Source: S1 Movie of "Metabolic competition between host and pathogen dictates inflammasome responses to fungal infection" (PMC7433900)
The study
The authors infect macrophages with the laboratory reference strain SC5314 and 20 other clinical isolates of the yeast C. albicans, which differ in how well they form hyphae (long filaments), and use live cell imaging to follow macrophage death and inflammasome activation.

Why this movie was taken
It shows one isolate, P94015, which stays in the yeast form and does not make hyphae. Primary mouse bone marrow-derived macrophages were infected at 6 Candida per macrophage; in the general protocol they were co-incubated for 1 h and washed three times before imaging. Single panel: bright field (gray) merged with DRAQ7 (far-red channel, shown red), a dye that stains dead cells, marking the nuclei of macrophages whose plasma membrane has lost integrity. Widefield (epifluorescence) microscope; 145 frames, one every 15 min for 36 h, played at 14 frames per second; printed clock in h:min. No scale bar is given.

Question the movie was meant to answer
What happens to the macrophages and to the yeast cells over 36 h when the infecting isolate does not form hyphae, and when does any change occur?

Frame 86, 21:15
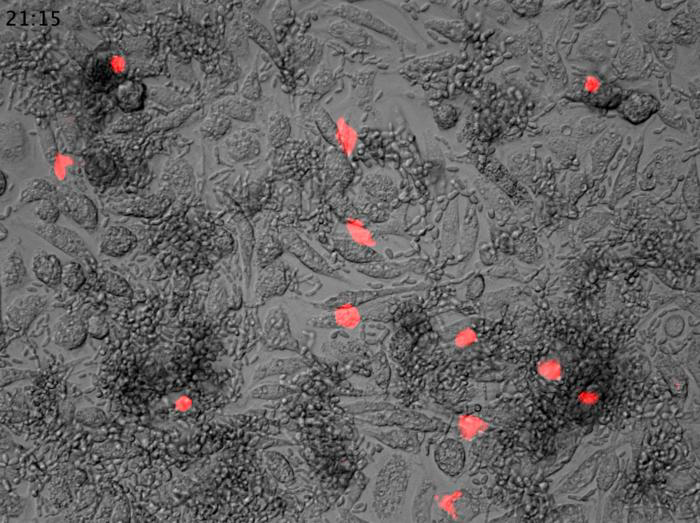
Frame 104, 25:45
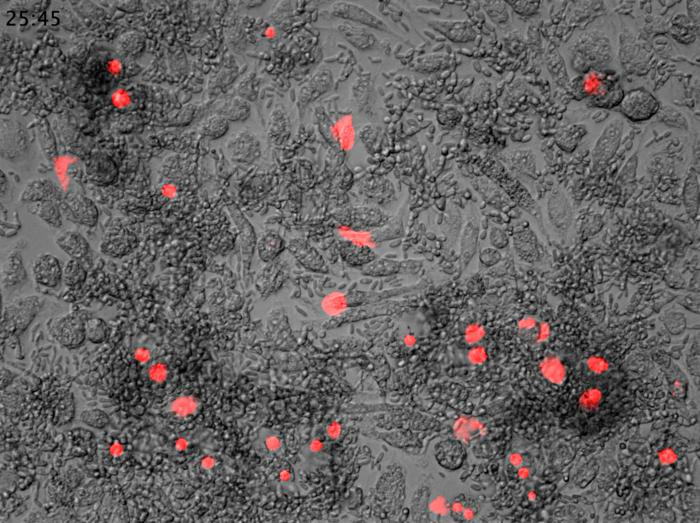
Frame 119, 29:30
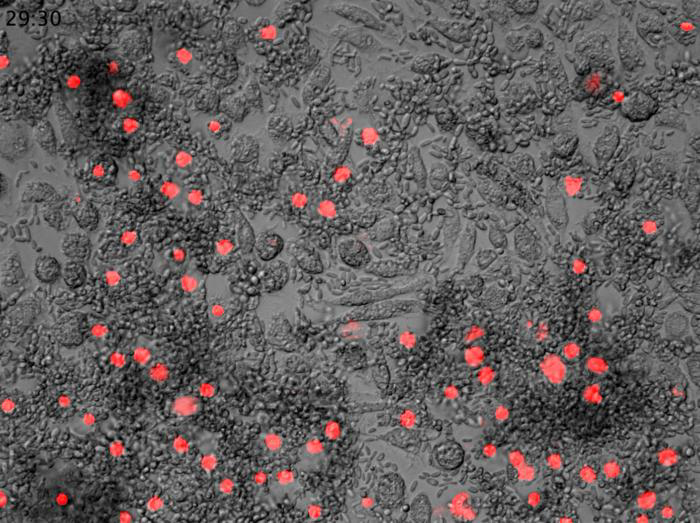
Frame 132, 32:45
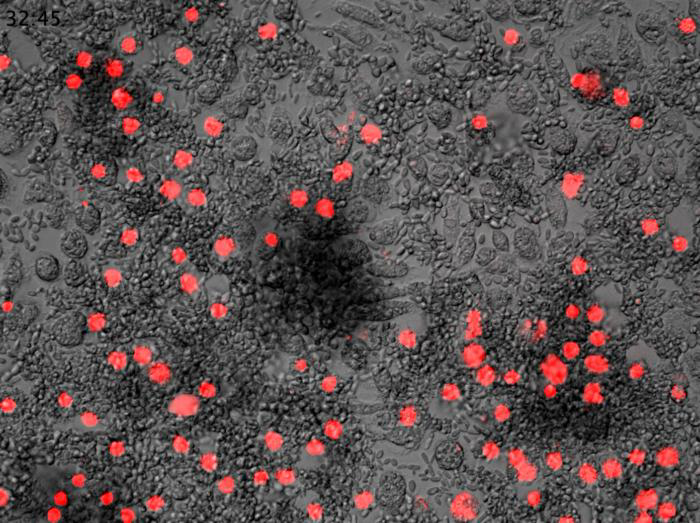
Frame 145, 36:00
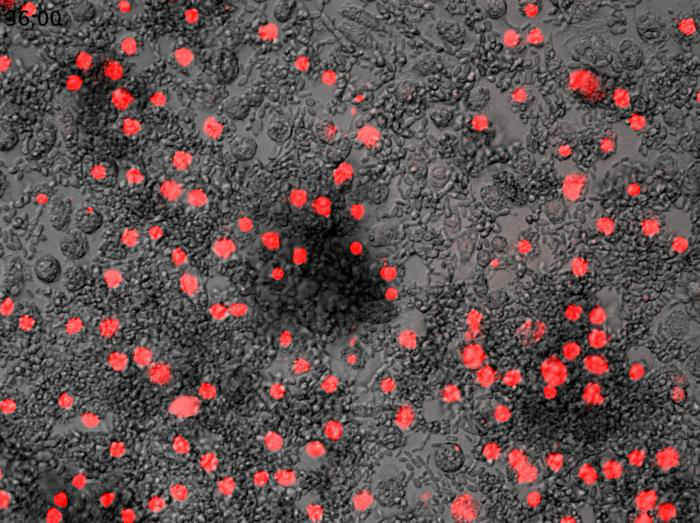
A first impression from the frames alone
Long-persistent dead nuclei lose DRAQ7 almost in step during the mass-death wave, while nuclei in the mats stay bright. Seen: several pale, large nuclei stained for many hours thin into streaks or ghosts between about 26:30 and 29:30, although they lie far apart; compact nuclei in the mats keep their signal. Known: DRAQ7 binds DNA, so fading means lost DNA, lost dye or defocus. Inference: a shared trigger is plausible, such as nuclease or protease released by dying macrophages, acidification of the medium, or already open chromatin crossing a digestion threshold. DRAQ7 counts then underestimate cumulative death.

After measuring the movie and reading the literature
Six old dead-cell DNA patches fade late
Six pale patches of long-stained DNA, apparently left by macrophages that died early and lying outside the yeast mats, lose their stain while most other macrophages are dying, but part of the apparent synchrony comes from dips in the red channel that affect the whole picture at once.

The cause of this fading cannot be tested here: there is one DNA dye, one focal plane, one field, no raw far-red data and no other movie.

Early in the infection a few macrophages die. Some of their DRAQ7-stained remains are carried and stretched by living macrophages for hours, becoming pale sheets without the shape of a nucleus. At frame 92 there are 13 stained objects. Six lie on open ground, and all six are lost, mostly between about 25 and 30 h; none of the other seven is, although one ends at 73% by one measure. The six thin, develop holes, split or leave strands, while neighbouring cells stay sharp and fresh nuclei bright. Of 60 objects at frame 112, only these six remnants are lost by about 35 h. The grouping was made after seeing the outcome.

The synchrony is weaker than it looks. The whole red channel dips at frames 98, 100, 106 and 108 by a roughly constant number of grey levels, without a matching change in bright-field sharpness or drift. A slower dip near frame 117 takes two kept nuclei to 12-17% of their earlier signal, and they recover. So it is not true that mat nuclei simply stay bright. Changes in the five objects first measured follow the kept ones at r = 0.64 to 0.95. After a rough correction they start to fall between frames 102 and 108 and reach half between 106 and 114. Clipping may hide an earlier decline, and small remnants also vanished before the wave.

The simplest reading is that exposed, spread DNA is degraded or removed as yeast and dying cells accumulate. C. albicans with macrophages is known to produce DNA-degrading medium; host nucleases and pulling apart by neighbours are alternatives. Dye redistribution is not excluded. Age alone is not enough, since one equally old object persists. A shared trigger from the death wave is neither shown nor excluded.

The source passages do not mention the loss and use DRAQ7-positive cells as the death count. The published curves for this isolate end at 24 h. The undercount here is six objects against 129-170 red components late in the movie. What remains new is a late, single-object example of a known process, with an instrumental overlay. DNase inhibition, a histone label and raw data would settle it.

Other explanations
Focus loss alone (0.07): against, bright field and neighbouring nuclei stay sharp and the loss is permanent; for, the reversible dip of J and K could be local focus, and no z-stack exists. Display artefact alone (0.05): against, the 7 non-open objects end at 0.73 or more. Photobleaching (0.03): against, most other long-stained objects brighten. Competition for the dye pool (0.6 micromolar DRAQ7) during mass death (0.1): fits the timing; against, kept and young nuclei brighten afterwards. Engulfment or pulling apart by neighbours (0.2 as contributor): remnants were carried along and stretched by living macrophages for hours, scraps cling to cells in A, E and Bo; against, D opens holes in its middle. Masking by yeast (0.03): bright ground shows where red was. Age or swelling plus exposure, with no trigger (0.3): lost objects are large (410-662 px at frame 92), but sizes overlap the kept ones (235-555 px), and F, visible from about frame 23, persists, so age alone fails.

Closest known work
PMC6904331 (passages opened): C. albicans makes mouse macrophages, BMDM included, release extracellular DNA; added DNase degrades it; supernatant of macrophages with live yeast degrades about 25% of a test DNA fragment, while supernatants with killed yeast or without yeast do not. Same: yeast, macrophages, extracellular DNA and its degradation. Differs: strain SC5314 and first 4.5 h. Left as new: only the late disappearance of six individual remnants in one field of P94015, and its overlap with mass death. PMC3934966 (not opened, abstract): trap-like structures from dying macrophages with C. albicans. PMC9381713, PMC10242134 (not opened): DNase1 and DNase1L3 clear extracellular chromatin. PMC12542999 (not opened): macrophage DNases and neutrophil traps. My searches found no paper on late loss of DRAQ7 as a counting bias.

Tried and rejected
My first window list misfiled Bo (window 'bottom') as kept at 2.35 because a newly dead cell entered it; crops show it was lost. Automatic tracks were used only to find candidates because identities swap; at least A to D are visible earlier than the tracks start. A pure gain model for the dips was rejected. Global defocus as sole cause was rejected by flat Laplacian and unchanged edge gradient of young nuclei. 'Mat nuclei stay bright' was rejected as worded: J and K dimmed, then recovered. Object L was dropped (no signal in the reference period). Small remnants also vanished before the wave (tracks ending at frames 19-53), though swaps make their number unsafe; this speaks against a cause unique to the wave.

